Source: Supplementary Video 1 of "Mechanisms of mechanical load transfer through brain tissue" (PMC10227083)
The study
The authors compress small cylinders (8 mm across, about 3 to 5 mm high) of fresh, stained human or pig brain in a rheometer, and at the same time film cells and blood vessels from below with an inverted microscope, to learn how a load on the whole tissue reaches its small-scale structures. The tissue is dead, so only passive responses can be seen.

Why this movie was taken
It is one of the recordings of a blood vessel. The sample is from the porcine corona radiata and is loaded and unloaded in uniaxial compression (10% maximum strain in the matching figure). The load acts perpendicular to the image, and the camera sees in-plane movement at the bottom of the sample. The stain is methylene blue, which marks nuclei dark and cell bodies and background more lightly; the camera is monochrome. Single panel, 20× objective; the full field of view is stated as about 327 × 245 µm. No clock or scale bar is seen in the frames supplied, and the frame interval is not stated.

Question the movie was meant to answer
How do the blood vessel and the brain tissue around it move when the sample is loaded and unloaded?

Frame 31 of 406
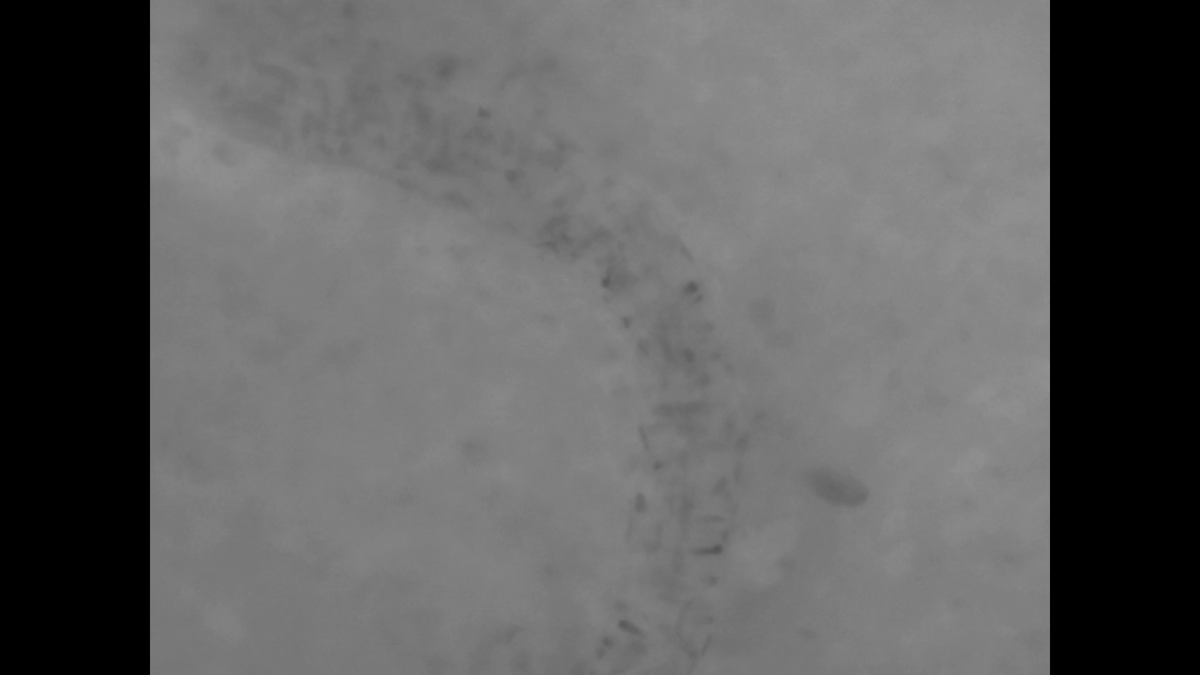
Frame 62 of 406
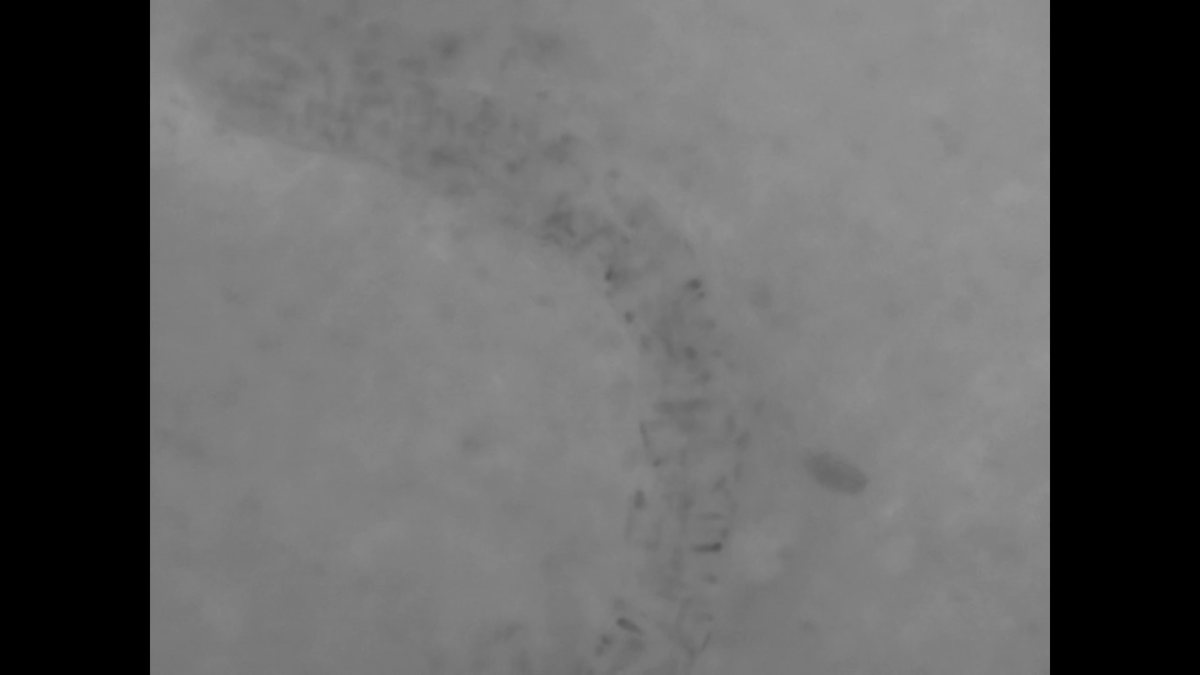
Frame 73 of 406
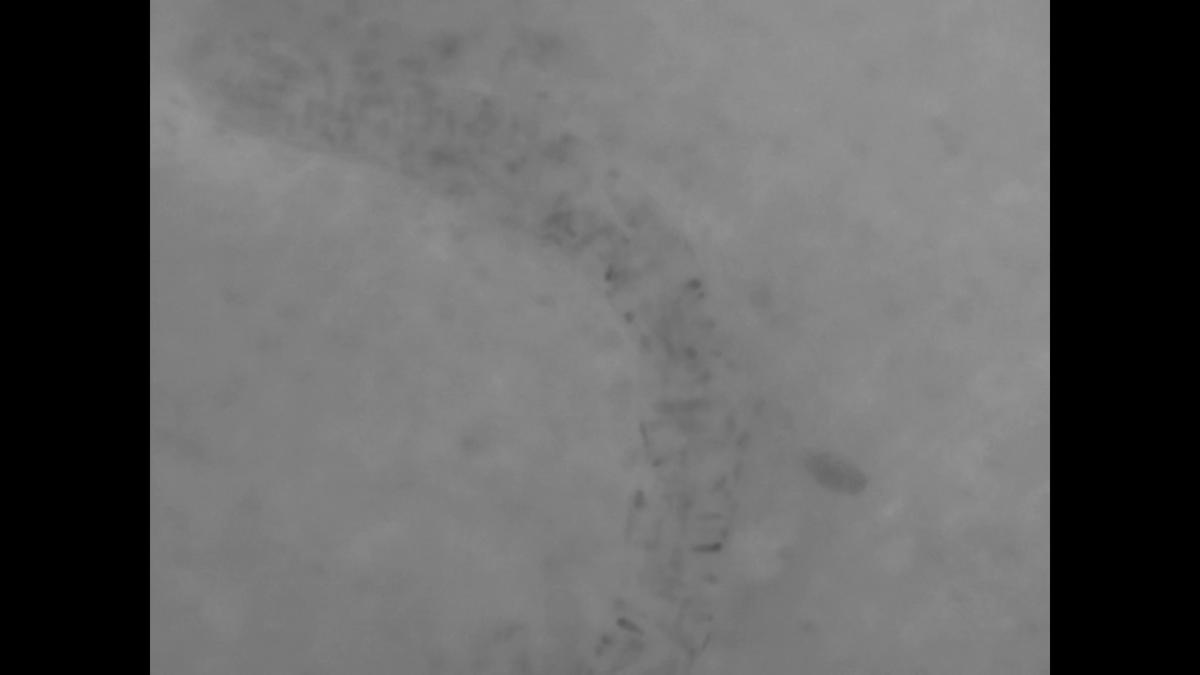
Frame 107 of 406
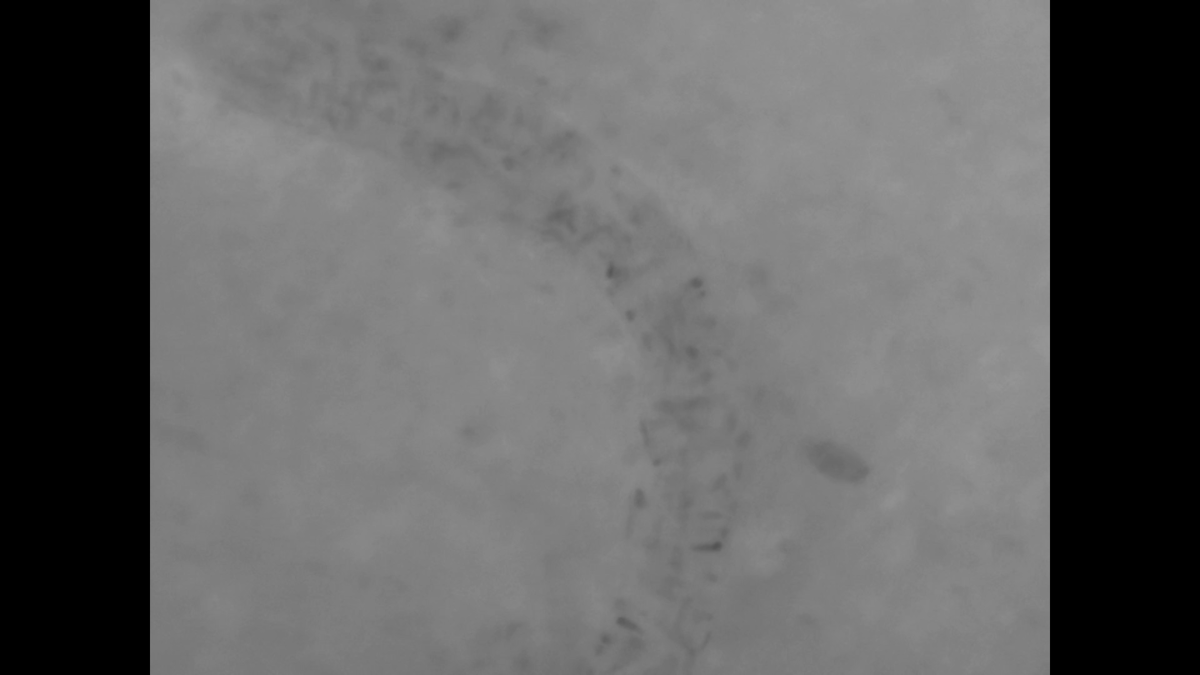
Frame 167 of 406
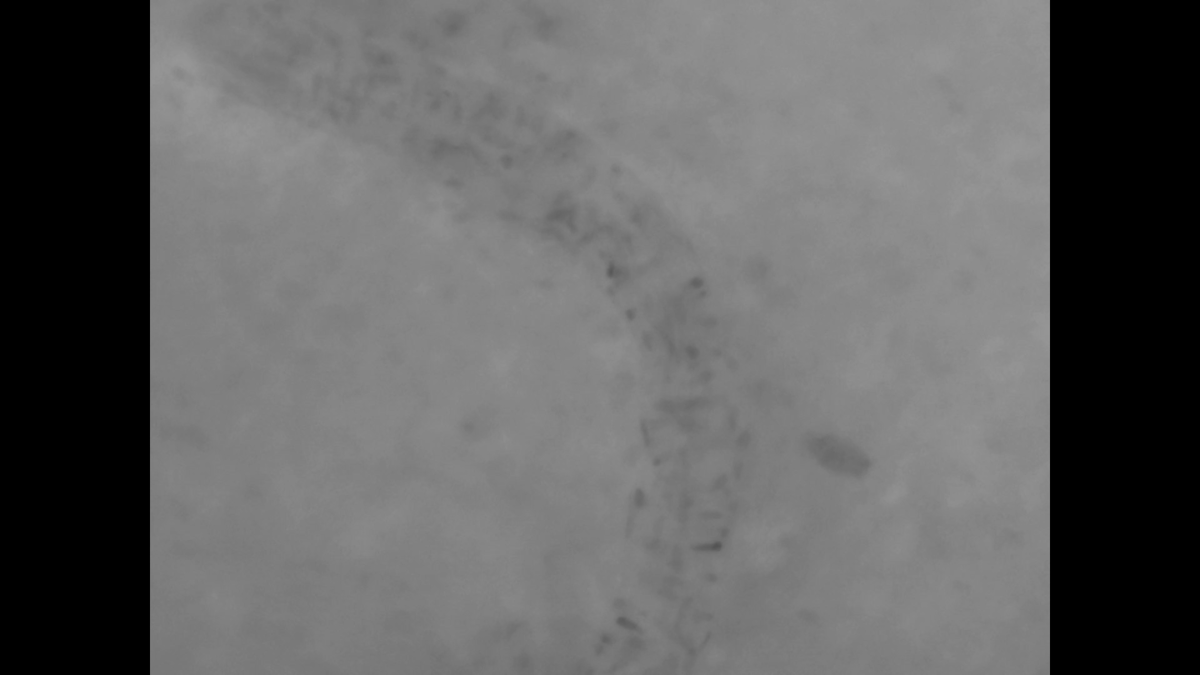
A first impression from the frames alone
Tissue slides along the lower vessel but carries the upper vessel with it: coupling may depend on vessel direction relative to tissue motion. Seen: the tissue moves mainly parallel to the lower vessel. The lower wall nuclei move only about 2 µm, while the body beside them moves about 15 µm. Past the bend, the same motion runs largely across the vessel, and the upper stretch is carried 7 to 16 µm. Inference: a thin perivascular layer may resist axial shear weakly but still transmit transverse push, so a curved vessel would be a partly debonded fibre in one segment and a transversely dragged one in the next. The bend would then be where strain concentrates. The background does not raise dependence on orientation. Unequal focal depth, or anchoring of the lower vessel, could give the same contrast.

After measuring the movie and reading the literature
Brain tissue slips along vessel, pushes it sideways
When dead pig brain is squeezed, tissue moves lengthwise past a blood vessel that hardly follows, while part of the same vessel is pushed sideways with the tissue; the source paper already reports the sliding and notes that it occurs where vessel and tissue motion are aligned.

The contrast is real, but its headline is already printed, and the cause cannot be settled: no depth data exist, and one prediction of my preferred explanation failed.

As dead pig brain is loaded, tissue flows upward on both sides of the vessel. Beside the lower vessel, nearly parallel to that flow, tissue moves 7 to 11 µm over most of the stretch and the vessel about 1.3 µm. At the far upper left, about 74 degrees to the flow, vessel and tissue move sideways almost equally, 14 against 15 µm. Plateau noise is at most 0.2 µm.

Splitting motion along and across the vessel refines the reader's account. Lengthwise, the vessel follows less than 40% of tissue motion in 11 of 11 bins on loading, and at most about 40% in 11 of 11 on unloading. These are bins of one vessel, not eleven vessels. The upper stretch therefore slips too; redrawing the axis blurs the vessel's own lengthwise motion there, but the slip stays positive. Angle alone does not set sideways carriage on loading: at 65 to 74 degrees it ranges from 29% to 95%.

I first read this as carriage growing with distance from a held lower end. Unloading speaks against a rule: the far upper stretch then follows only 52%, while a lower bin follows 92%. A length test was indecisive, 1.1% vessel path change against 2.6% for a tissue-carried path, with large local scatter. A stiff, locally restrained vessel in weakly shearing tissue remains the best guess, at 50%. Sticking to the glass or unequal depth remains open; near-frictionless contact is the authors' assumption, and steady sharpness is a weak test. Debonding is untested: the left side shows a graded change that soft shear would give.

Video 2, one more vessel, shows the split at first: 0.0 to 0.3 µm lengthwise in 5 of 5 bins, against 3.0 to 4.8 µm in tissue above, with 1.5 to 2.9 µm sideways. Soon afterwards its left part moves lengthwise as well.

Fig. 4a plots this movie's displacements, the Movie S1 legend describes moving upper, still lower and sliding tissue, and the Discussion says detachment occurred where the vessel was aligned with brain cell displacement. The nearest outside paper opened ties vessels to tissue in a rat model and finds larger stress in aligned vessels. What is left is a component-wise refinement from one vessel, with brief agreement from a second.

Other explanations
1. Direction-dependent interface alone (reader; alignment also noted by authors). For: axial ratio below 0.4 in 11 of 11 bins, across ratio 0.94-0.95 in 2 bins; axial slip on unloading too. Against: across ratio only 0.28-0.41 in six loading bins between 65 and 17 degrees. 20% as sole cause.
2. Unequal depth, or part of the vessel sticking to the glass. For: wide-field, no z data; a vessel lower end stuck to the glass would also look anchored. Against: Methods treat the contact as near frictionless with PBS, sharpness is similar (upper 0.31-0.36, bend 0.32-0.35, lower 0.35-0.37) and steady, but this index is blunt and not calibrated against a known depth change. 25%.
3. Tracking, codec or drift: noise at most 0.2 µm; authors' manual tracks agree (Fig. 4a). Under 3%. Hand-drawn axis error is real for the upper along-component.
4. Active vessel response: excluded by dead tissue.

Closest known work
PMC10227083 (source, opened): same vessel, same slip, same alignment statement. Left as new: only the along/across split, axial slip beside the carried upper stretch, and non-repeat of the sideways gradient on unloading.
PMC8217506 (opened by keyword), nearest outside paper: rat finite-element model in which vessels aligned with tissue stress bear larger stress; same orientation theme, but vessels are tied to tissue, so no slip.
PMC9065595, PMC7809851, PMC8599150 (not opened; openings seen): head models including vasculature.

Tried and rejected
Angle alone as sufficient cause: rejected on loading. Distance from a held end as a general rule: rejected, fails on unloading. Inextensible vessel: not decided. Focus change: no sign, weak test. Across ratios where tissue moves under about 2 µm across: unusable. Late Video 2 tracks: not used for ratios. Six literature searches found no other experimental report; open papers only.

